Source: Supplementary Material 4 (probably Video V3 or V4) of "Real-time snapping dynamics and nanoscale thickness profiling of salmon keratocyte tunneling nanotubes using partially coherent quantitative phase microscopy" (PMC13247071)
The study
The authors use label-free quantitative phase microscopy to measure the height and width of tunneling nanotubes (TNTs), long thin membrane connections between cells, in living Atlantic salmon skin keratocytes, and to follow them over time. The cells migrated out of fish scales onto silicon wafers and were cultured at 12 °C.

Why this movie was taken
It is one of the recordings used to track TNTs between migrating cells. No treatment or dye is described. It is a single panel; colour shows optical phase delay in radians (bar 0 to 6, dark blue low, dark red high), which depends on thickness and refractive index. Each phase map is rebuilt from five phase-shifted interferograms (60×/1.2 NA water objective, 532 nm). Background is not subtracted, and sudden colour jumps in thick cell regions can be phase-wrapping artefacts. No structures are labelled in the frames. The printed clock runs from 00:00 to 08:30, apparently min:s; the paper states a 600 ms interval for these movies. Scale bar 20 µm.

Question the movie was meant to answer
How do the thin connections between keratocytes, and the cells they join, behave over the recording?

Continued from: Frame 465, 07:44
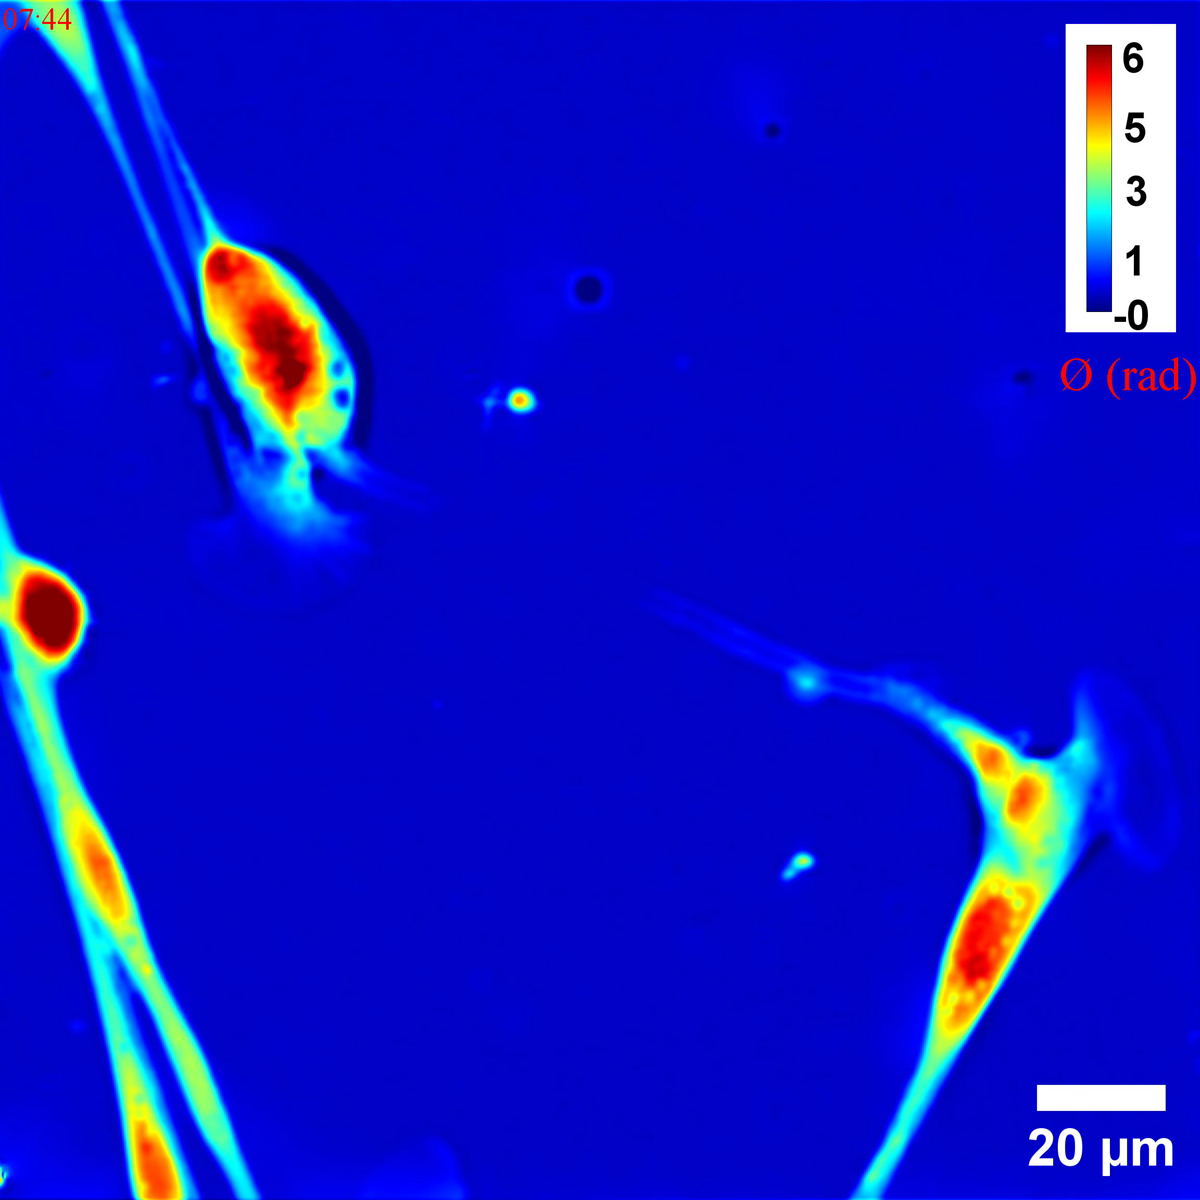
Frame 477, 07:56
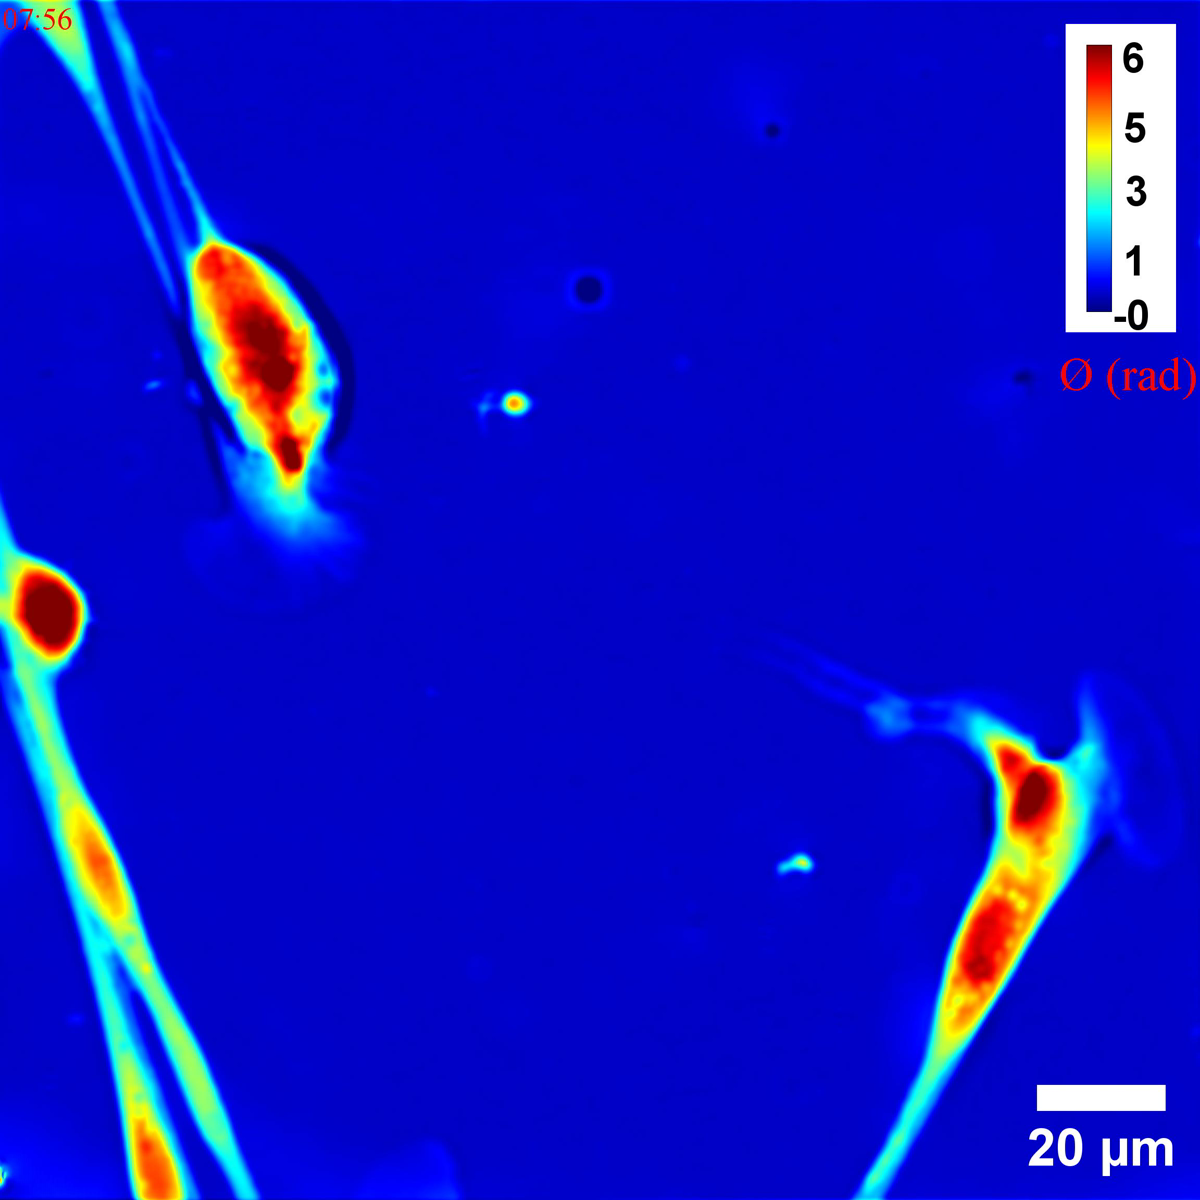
Both cells are now taking up what is left of the bridge. The lower cell keeps the long remnant: its bulge travels another 14 µm toward the body, but over 12 s rather than 6 and slowing further, while the segment beyond the bulge also shortens. Passive recoil is running down; actomyosin contraction may now contribute, but the movie cannot separate the two.

The lower cell's two thick spots at the arm base gain phase and nearly merge, and the small bump between arm and fan is absorbed. This fits cytoplasm and membrane being packed back as the arm shortens, rather than cargo delivered from the partner. However, the pair's summed phase has risen by far more than the bridge ever held, so returned bridge material can be only a small part of the thickening. The fan edge, probable nuclear region and tail barely move, so they probably remain anchored.

The upper cell's stub fades as its body draws back another 2–3 µm. A thick ridge grows from the body into the base of the sheet, whose front holds still. This strengthens the idea that the sheet belongs to this cell; the ridge could be displaced cytoplasm or a contracted fold. The detached neighbouring process pulls its tip back by about 5 µm, and its knob, left behind, shrinks.

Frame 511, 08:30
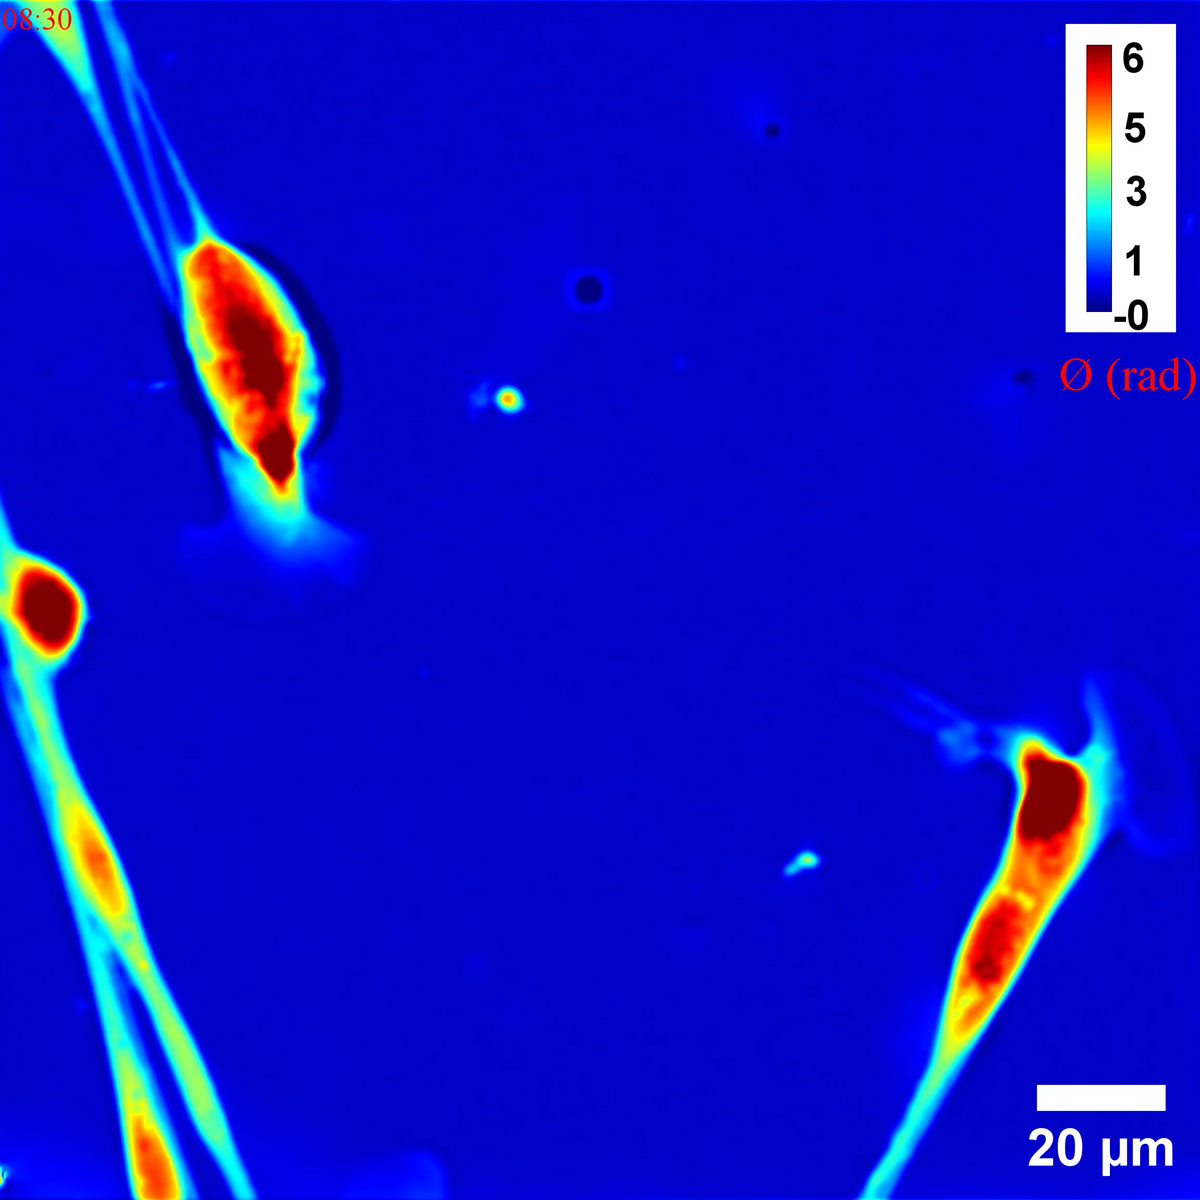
The broken bridge is being resorbed by the lower cell, and its recoil is nearly spent. The bulge moves another 11–12 µm toward the body, but its speed falls from roughly 0.5 to under 0.2 µm/s within this half minute. Slow cortical relaxation or actomyosin contraction probably sets the pace now; the movie cannot separate them. The arm shortens mainly between bulge and body, while the blurred remnant beyond stays recognisable.

The lower cell's two thick spots fuse into one mass at the arm's base, and the body between it and the probable nucleus also gains phase. Returning cytoplasm and membrane may pile up faster than they spread, but the summed phase keeps rising, so a change of shape alone does not account for it; inflow from processes outside the view or an optical effect of the rounded body may add. The tail stays attached, and the fan edge resumes a small advance of about 1.5 µm.

The upper cell's ridge thickens and pushes about 2 µm into the sheet, whose faint front also advances slightly while the former bridge-bearing flank smooths inward. The knob left by the neighbouring process disappears. Protrusion thus outlasts the connection. The pair ends separated, without visible reconnection, and cargo exchange was never demonstrated.

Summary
Two migrating salmon keratocytes share a thin, taut bridge, and their movements set its fate. In fish keratocytes generally, actin pushes the front while contraction of actomyosin retracts the rear [PMC6050267]. From 00:00 to 07:26 the lower cell advances behind its thin fan while its body follows steadily but more slowly, so the cell lengthens; the upper cell, after a small early shift, slides roughly the opposite way. The bridge pivots about 11–12° and stays straight. Its stretch between the bulge and the upper cell lengthens by about 11 µm, a third of its length, and thins, while the distance from the bulge to the lower arm stays constant. Small membrane fins collapse and regrow along the lower arm.

At 07:36, within 1 s, the cells spring apart and the bridge dims near the upper cell. At 07:38 a gap appears, and by 07:44 it is about 40 µm. By then the neighbouring process has also lost visible contact with the sheet beside the upper cell. The lower cell keeps the longer remnant, whose bulge recoils fast, then slowly, until 08:30. Both bodies gain phase, probably in part by rounding, while their thin fronts stay spread. The spindle cells barely change, so the response is confined to the formerly joined pair and attached processes.

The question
The movie answers this partly. It shows clearly how this one connection behaves mechanically: it is towed, pivots and stretches under tension (00:00–07:26), yields near one end (07:36–07:38), recoils (07:44–07:56) and is drawn into the lower cell (08:30). The joined cells keep crawling until failure, then their bodies recoil and thicken while their fronts hold.

It does not show how the bridge formed, whether its ends were open, whether it contained actin, or whether anything passed through. Before the break, towing explains the bulge's movement; afterwards, retraction does. Calling the bridge a TNT remains an inference. Another recording of the study (Supplementary Material 5) also shows a straight bridge parting and its remnants going slack, so such failure is not unique, but two cases do not show what is typical.

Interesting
1. Before failure, almost all of the bridge's lengthening lies between the bulge and the upper cell, the segment that later parts, at about 1.5 µm/min on the printed clock. In HEK293 cells, TNTs that broke within 5 min had elongated at about 0.95 µm/min and stable ones at 0.35 µm/min, perhaps because internal actin growth could not keep up [PMC9551289]. The same limit could explain this break. Moderate confidence; actin and membrane labels across many ruptures would test it.

2. The upper cell's centre gains phase in the same second as the cells first spring apart and the bridge dims, with no clear rise beforehand. A contraction may have broken the bridge, or its yielding may have let the body round up; one frame per clock second cannot order them. Low confidence in either. Faster imaging with a myosin reporter, and laser cutting of intact bridges, could separate cause from consequence.

3. The bulge moves about 15 µm in 6 s, another 14 µm in 12 s, then 11–12 µm in 34 s. Elastic recoil probably gives way to cortical relaxation or actomyosin retraction. I am confident of the slowing, less so of the mechanism, and absolute speeds would be higher if frames were really 600 ms apart. Laser cutting with and without myosin inhibition would test it.

4. The pair's summed phase was steady before the break and then rises by about a third, several times what the bridge held, while the spindle cells stay constant. Reshaping alone should conserve it, so inflow from processes outside the view, or an optical effect of rounded bodies, must contribute. Unwrapped phase at several focal planes would tell how much of the thickening is redistributed dry mass.

